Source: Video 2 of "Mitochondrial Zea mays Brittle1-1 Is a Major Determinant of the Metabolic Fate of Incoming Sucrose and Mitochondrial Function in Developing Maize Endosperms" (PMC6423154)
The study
The authors study Brittle1-1 (ZmBT1-1), a carrier protein of maize endosperm, using a mutant lacking it and transgenic maize plants expressing modified versions designed to go to a chosen organelle.

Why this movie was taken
To check where one engineered version goes in living cells. Leaves of maize (HiII, not the mutant) express MitTPr-ΔTP-ZmBT1-1-GFP from the Ubi-1 promoter: ZmBT1-1 without 24 N-terminal amino acids (a potential plastid transit peptide), with an added mitochondria-targeting pre-sequence (N-terminus of the F1-ATPase γ-subunit) and GFP. Confocal microscopy, 488 nm excitation, single panel. Green: GFP (515/30 filter). Red: emission above 650 nm; the paper does not say what it reports, but in leaves this is normally chlorophyll autofluorescence of chloroplasts. 30 frames, 512 by 512 pixels; frame interval and scale are not given.

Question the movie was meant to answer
How is the GFP signal distributed in leaf cells, what size and shape does it have, and does it move?

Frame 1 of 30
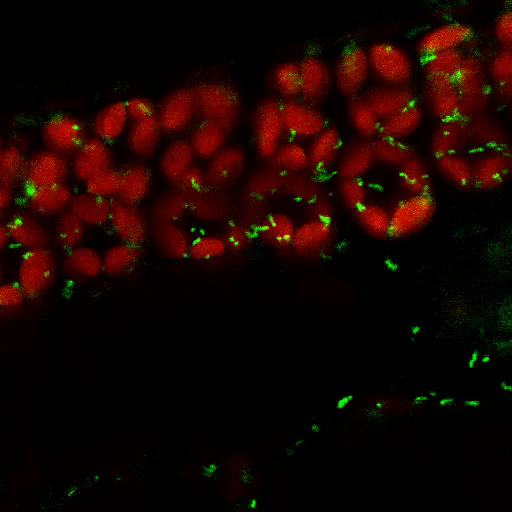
Maize leaf cells are handling a rerouted carrier. ZmBT1-1 belongs to the mitochondrial carrier family, but in endosperm it is known from other work to bring ADP-glucose into amyloplasts for starch synthesis [PMC5215005]. Here it has lost its potential plastid transit peptide and gained a mitochondrial pre-sequence, which import machinery in the mitochondrial membranes would normally recognise. GFP reports where the protein ends up, but not which address took it there: in earlier work ZmBT1 itself was found in both plastids and mitochondria, with the plastid address at its N-terminus and the mitochondrial one inside the protein [PMC4043945].

The chlorophyll-rich cells, probably mesophyll, hold large oval chloroplasts pressed into a thin peripheral cytoplasm, in places forming rings around a dark interior that is probably vacuole. GFP does not fill or outline these chloroplasts. It sits in separate dots and rods, typically about a third of a chloroplast long and in a few cases more than half, wedged between and beside them; the few overlaps could be organelles lying above or below within the optical section. Similar bodies are strung along the edge of a large, nearly chloroplast-free area, probably the thin cytoplasm of a vacuolated epidermal cell, so the GFP compartment does not depend on chloroplasts being nearby.

Size, shape and number fit mitochondria, about a micrometre or two long if these chloroplasts are of usual size. Without a mitochondrial marker, peroxisomes or other small organelles remain possible, and one frame cannot show movement.

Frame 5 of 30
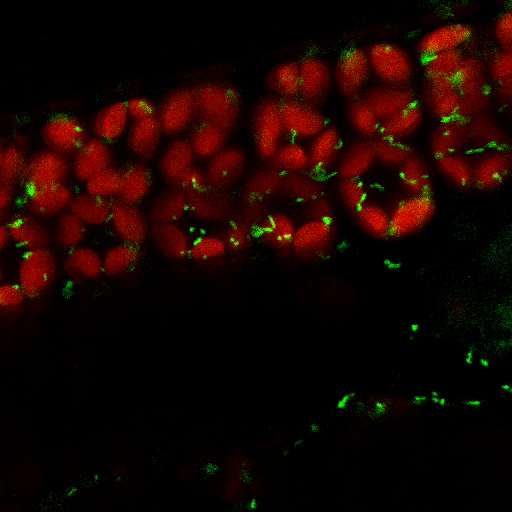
The GFP-bearing organelles are mobile and flexible, but over these frames most only shuffle within about their own length. The chloroplasts hold their positions, so the shifts belong to the small organelles and not to the leaf sliding. Below the ring-shaped mesophyll cell, a compact body opens into a shallow curved rod. In the mesophyll cell beside the ring, two rods lying over a chloroplast meet end to end by frame 4 and read as one bent thread that, with the cluster at its other end, is about as long as a chloroplast. Fusion or simple end-to-end contact would look alike. In the presumed epidermal cytoplasm, a straight rod bows, tilts, then becomes more irregular, while one body along the lower strand resolves into two spots that shift relative to their neighbours. That could be fission, two touching organelles parting, or one tilting through the optical section.

Bending and lengthening fit mitochondria better than round, unstressed peroxisomes, but do not prove it, because peroxisomes elongate into tubules under oxidative stress [PMC4740372]. In other plant cells, myosin moves mitochondria along actin; here, tethering with short pulls or thermal jiggling would both fit, since no body makes a long directed run. Speed cannot be judged without a frame interval. GFP still does not fill the chloroplasts, as expected if the carrier stays within its new compartment.

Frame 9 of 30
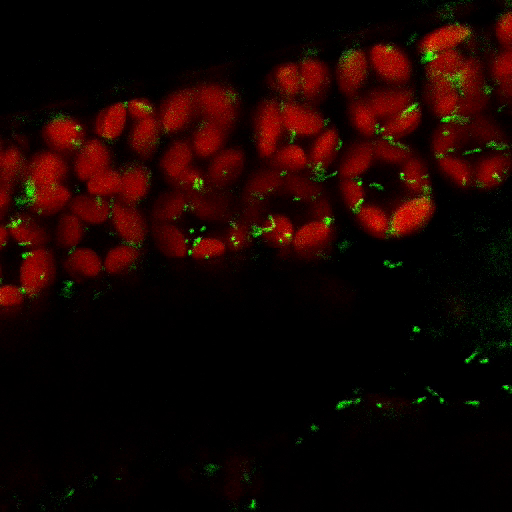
The GFP-bearing organelles keep changing shape and partners, most actively in the thin cytoplasm of the presumed epidermal cell. Along its lower strand, an oblique rod resolves into two bodies, which spread into line, draw together, and by frame 9 look like one rod again. Farther along, a cluster reads briefly as a longer rod, then as separate pieces. Such reversals weaken the case for lasting fission noted earlier. Touching and parting, or tilting through the optical section, are likelier; in other plant cells mitochondria also fuse and divide, but no exchange of contents is shown here.

Nearby, the irregular rod straightens and swings oblique without travelling far, probably pulled along actin or carried by cytoplasmic flow. Bodies wedged between mesophyll chloroplasts change much less, perhaps because crowding or tethering restrains them.

Repeated elongation and bending still favour mitochondria, and the chloroplasts remain unfilled by GFP.

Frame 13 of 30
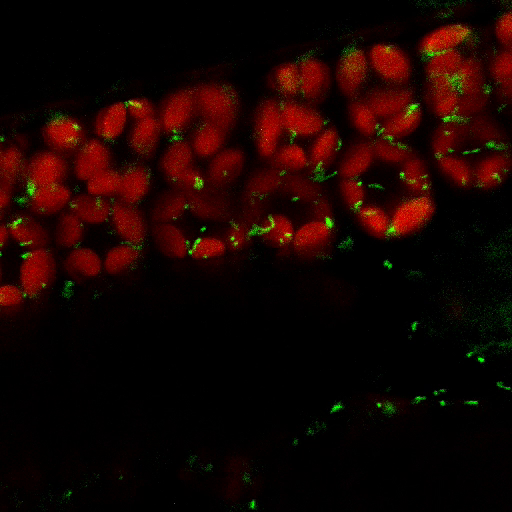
Some GFP-bearing organelles now travel while their neighbours stay put, which points to selective transport along tracks, probably myosin on actin, rather than jiggling alone. Below the ring-shaped mesophyll cell, the curved rod holds its form through frame 10. A fainter piece then stands apart, leaving a compact body almost in place. A small rod appears farther off in frame 12, about two body lengths on, and in 13 a dim blur lies roughly a body length from there, back toward the mesophyll. It may be the same piece travelling out, turning back and leaving focus, but the jumps are too large to be sure. Another short rod visits for one frame (11), so the frames probably sample some movements too sparsely.

On the lower strand, the long rod stretches along the strand, then shortens as its neighbour lengthens; fission, transfer or parting would all fit.

Mesophyll organelles are less restrained than I suggested: one appears between chloroplasts by frame 11, and another flattens from a clump into a thin band along a chloroplast. This pliability again favours mitochondria.

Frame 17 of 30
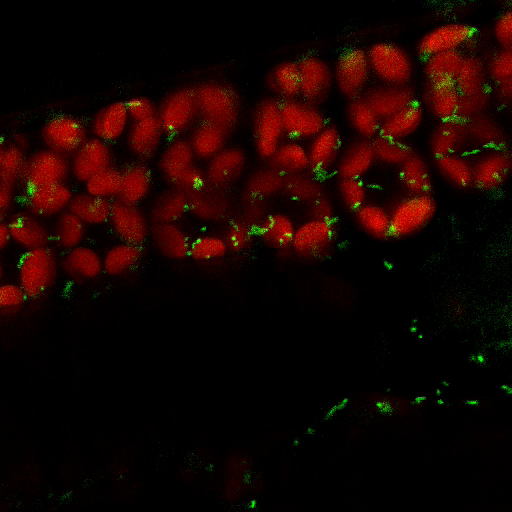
The GFP-bearing organelles are being moved and stretched individually, even in the crowded mesophyll. Part of the one flattened along a chloroplast in frame 13 seems to slide along its edge, with signal farther along in frame 14 and at the chloroplast's tip by 15, while a smaller, dimmer remnant stays at the starting place. That would fit a piece pulled off a stretched organelle, or one of two touching organelles leaving. Two organelles trading focus could look similar, but the chloroplast stays put. In the cell beside the ring, a clump at a chloroplast's end also draws out along it and reads as two bodies by 15 to 16.

In the presumed epidermal cytoplasm, a short body on the lower strand draws out to about twice its length, becoming a thin rod along the strand. Pulling on one end by myosin would fit, as would fusion with an unseen neighbour or tilting into the optical section. Farther along, a small body seems to approach a rod, touch it by frame 15 and then return, if it is the same one. A steady one-way stream would not produce that reversal, so motors or brief tethering are likelier. The compact body below the ring-shaped cell barely moves, which again implies selective anchoring.

GFP has faded by about a fifth since frame 1 while chlorophyll has not, probably bleaching, so faint organelles and thin ends may now drop from view.

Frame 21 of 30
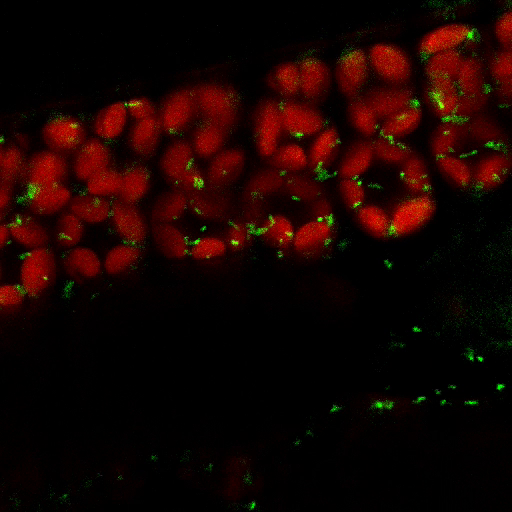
The GFP-bearing organelles keep regrouping, and one in the mesophyll makes the clearest directed run so far. The group that settled between two chloroplasts draws out in frame 18, and in 19 one body parts from it, leaving a dim remnant. That body then follows the margin of the neighbouring chloroplast in 20 and 21, a third of a chloroplast length or slightly more per frame. Steps of similar size along a curved path point to transport on a track, probably myosin on actin, even in this crowded cytoplasm.

On the lower strand, the long rod shortens by frame 18 with a small body just beyond its end. A similar body lies farther along in 19, and the next cluster has a bright spot on its near side in 20. If these are one piece, it broke away or parted and was carried along the strand. The remaining rod is compact from 19 on, perhaps because the pull was released.

Farther into the presumed epidermal cytoplasm, two spots close steadily and by frame 20 read as one short body, still so in 21. Fusion or simple contact would both fit. A second body appears beside another in frame 20, by arrival, separation or rising into focus.

The body below the ring-shaped cell again stays nearly put, supporting selective anchoring. GFP still does not fill the chloroplasts.

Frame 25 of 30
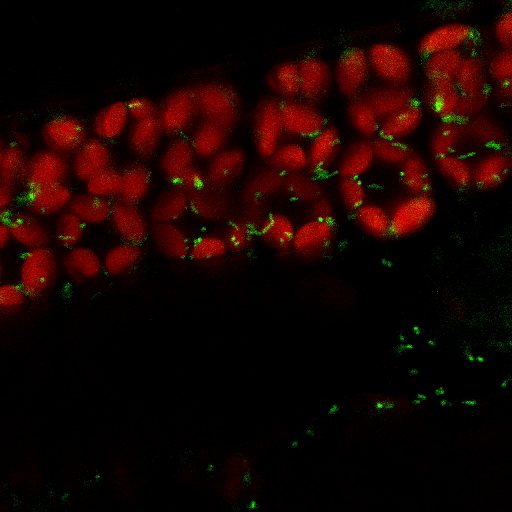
The GFP-bearing organelles in the presumed epidermal cytoplasm are being redistributed one at a time, and one seems to leave the lower strand. The paired bodies there separate in frame 22. One then stands off the strand in 23 and 24, and is gone from that spot by 25, when a fainter body appears farther into the cytoplasm. If it is the same organelle, myosin may have pulled it onto a branching actin track. It could equally have rejoined its neighbour while another rose into focus.

Nearby, a dim elongated body sharpens, bends and by frame 25 reads as two, so fission or parting would fit. Two small bodies meet in 22, part, and meet again in 25, which again argues that contact alone is not fusion. The body below the ring-shaped cell shows two lobes without travelling, consistent with anchoring and perhaps constriction, though the lobes separate and blur from frame to frame and its GFP is now only about half as bright as at the start.

In the mesophyll, the travelling body takes one more long step around the chloroplast in frame 22, slows in 23 and then stays put beside the bright body there. It has covered nearly one and a half chloroplast lengths since parting in 19. A run that ends in a stop fits motor transport followed by tethering, at a place where a faint spot already sat. The chloroplasts themselves stay put.

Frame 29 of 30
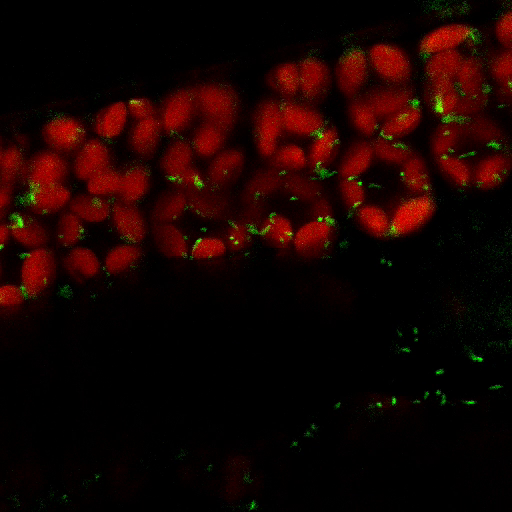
The GFP-bearing organelles keep making short, selective moves. On the lower strand, one of two touching bodies jumps about a body length away by frame 26, while its partner stays put. It then creeps partly back and turns upright, so it is probably pulled and released, or tethered, rather than swept by a steady stream. Farther down the strand, a body shrinks in frame 27 as a new one appears beyond it, and by 28 the next cluster has gained signal. That would fit a piece splitting off and being carried along actin. Off the strand, a brighter body appears in 26, more than two body lengths beyond the faint one seen in 25, and stays nearby; it may be that organelle carried on, or another rising into focus.

The anchored body below the ring-shaped cell now resolves into two spots, with the clearest gap in 27 and 28 and a shallower one in 29. Constriction and fission would fit, but so would two parting neighbours, and fading GFP makes a thin bridge between them hard to exclude. Another pair joins, parts and rejoins, again arguing for contact without lasting fusion.

In the mesophyll, signal spreads along one chloroplast's edge. Chloroplasts remain unfilled, so small, pliable, mobile mitochondria are still the best reading, unproven without a marker.

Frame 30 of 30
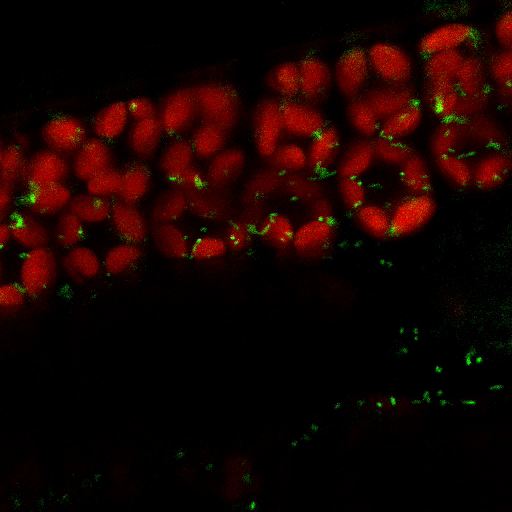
The GFP-bearing organelles are still parting and shifting one by one as the film ends. In the presumed epidermal cytoplasm, a bent, elongated body resolves into an upright rod and a rounded body with a clear gap between them. This pair has joined and parted before, so two touching organelles separating is likelier than fission. A nearby rod shortens to a dim spot, by contracting or tilting out of the section. On the lower strand, one body enlarges as its neighbour shrinks, and a faint new one appears on the strand, carried in or risen into focus.

Below the ring-shaped cell, the two spots remain paired in place, but the gap between them fills in again. They look tethered, and a completed division is doubtful. Another body appears near that cell's edge.

Throughout, the chloroplasts stay put and unfilled by GFP, while GFP has lost more than a third of its signal, probably by bleaching. The carrier most likely sits in mitochondria: small, flexible and individually moved, though a mitochondrial marker is needed to confirm this. The film cannot say whether the added pre-sequence took it there, because removing the plastid pre-sequence alone is reported to send Brittle1 to mitochondria [PMC7565455].

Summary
The rerouted carrier most likely ends up in mitochondria. From frame 1, GFP marks separate dots and rods, while the chlorophyll-rich plastids of the presumed mesophyll stay unfilled and in place through frame 30. In frames 1–9 the GFP-bearing organelles mostly shuffle, bend and regroup; two mesophyll rods meet by frame 4 and mostly read as one bent thread afterwards. By frames 10–17 some shift while their neighbours stay put; part of one seems to slide along a chloroplast (13–15), and a body on the lower strand of the presumed epidermal cell draws out into a thin rod. That rod shortens by frame 18, possibly releasing a piece that moves along the strand in 18–20. The clearest directed run is in the mesophyll: one body parts from a group (18–19), follows a chloroplast's margin for nearly one and a half chloroplast lengths, and stops by 23. From 22 to 30, epidermal bodies part, meet and part again, and the compact body below the ring-shaped cell resolves into two spots (clearest 27–28) whose gap partly fills by 30. Known myosin transport along actin, with tethering, would explain such selective movement, but neither is labelled here. Fission, separation of touching organelles and focus changes often look alike. GFP fades by more than a third while chlorophyll does not, probably bleaching.

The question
The movie answers partly. Distribution is clear: GFP lies in discrete bodies between and beside chloroplasts and along thin epidermal cytoplasm, without filling chloroplasts (frames 1, 9, 17, 25, 30). The bodies are dots, rods and occasionally longer thin forms (4–5, 17). Their typical length is about a third of a chloroplast's, roughly one to two micrometres if the chloroplasts are of usual size; some reach more than half, and touching bodies can span a whole chloroplast. They move individually, mostly over short distances with occasional runs (13–15, 18–23, 25–26), while chloroplasts hold still; speed cannot be measured without the frame interval. Mitochondria are the best reading: the companion film of GFP carrying only the mitochondrial pre-sequence (Video 3) shows the same kinds of dots, rods and threads beside unfilled chloroplasts. No marker confirms them here, and no label confirms the construct. The film does not show that the added pre-sequence is needed. The companion film of ZmBT1-1-GFP without it (Video 1, captioned TP-ZmBT1-1-GFP) also shows small bodies and threads beside unfilled chloroplasts, and ZmBT1 is reported to carry an internal mitochondrial signal [PMC4043945].

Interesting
1. The presumed epidermal cytoplasm shows more, shorter GFP bodies in frames 25 and 30 than in frame 1. Bleaching explains part of the shortening, since faint ends disappear, but allowing for the fading there are still about 15 bodies instead of about 11, with typical length down by roughly a fifth. Mitochondria may be fragmenting, perhaps under laser stress, or gathering from other depths. I am moderately sure of the change, unsure of its cause. Test with z-stacks, lower laser dose and fission inhibition.

2. Some bodies hardly move throughout, including rods in mesophyll cells and one rod on the lower strand that shifts by about a third of its length in 30 frames, while nearby bodies shift. Overall the mesophyll pattern changes less than the epidermal one; in Arabidopsis, mesophyll mitochondria are also slower than epidermal ones [PMC13012880]. This could mean tethering to plastids or other membranes; mitochondria in tobacco leaf are known to be tethered to the ER [PMC7125145]. I am fairly sure of the persistence, unsure of contact. Test by tracking with plastid, ER and actin markers, and with latrunculin.

3. Epidermal bodies repeatedly touch and part (14–17, 22–25, 26–30), whereas two mesophyll rods stay end to end from frame 4 with only slight gaps. Such contacts might allow brief exchange or be mere collisions. I am fairly sure of the approaches, with no evidence for exchange. Test with a photoconvertible mitochondrial matrix protein and faster imaging.

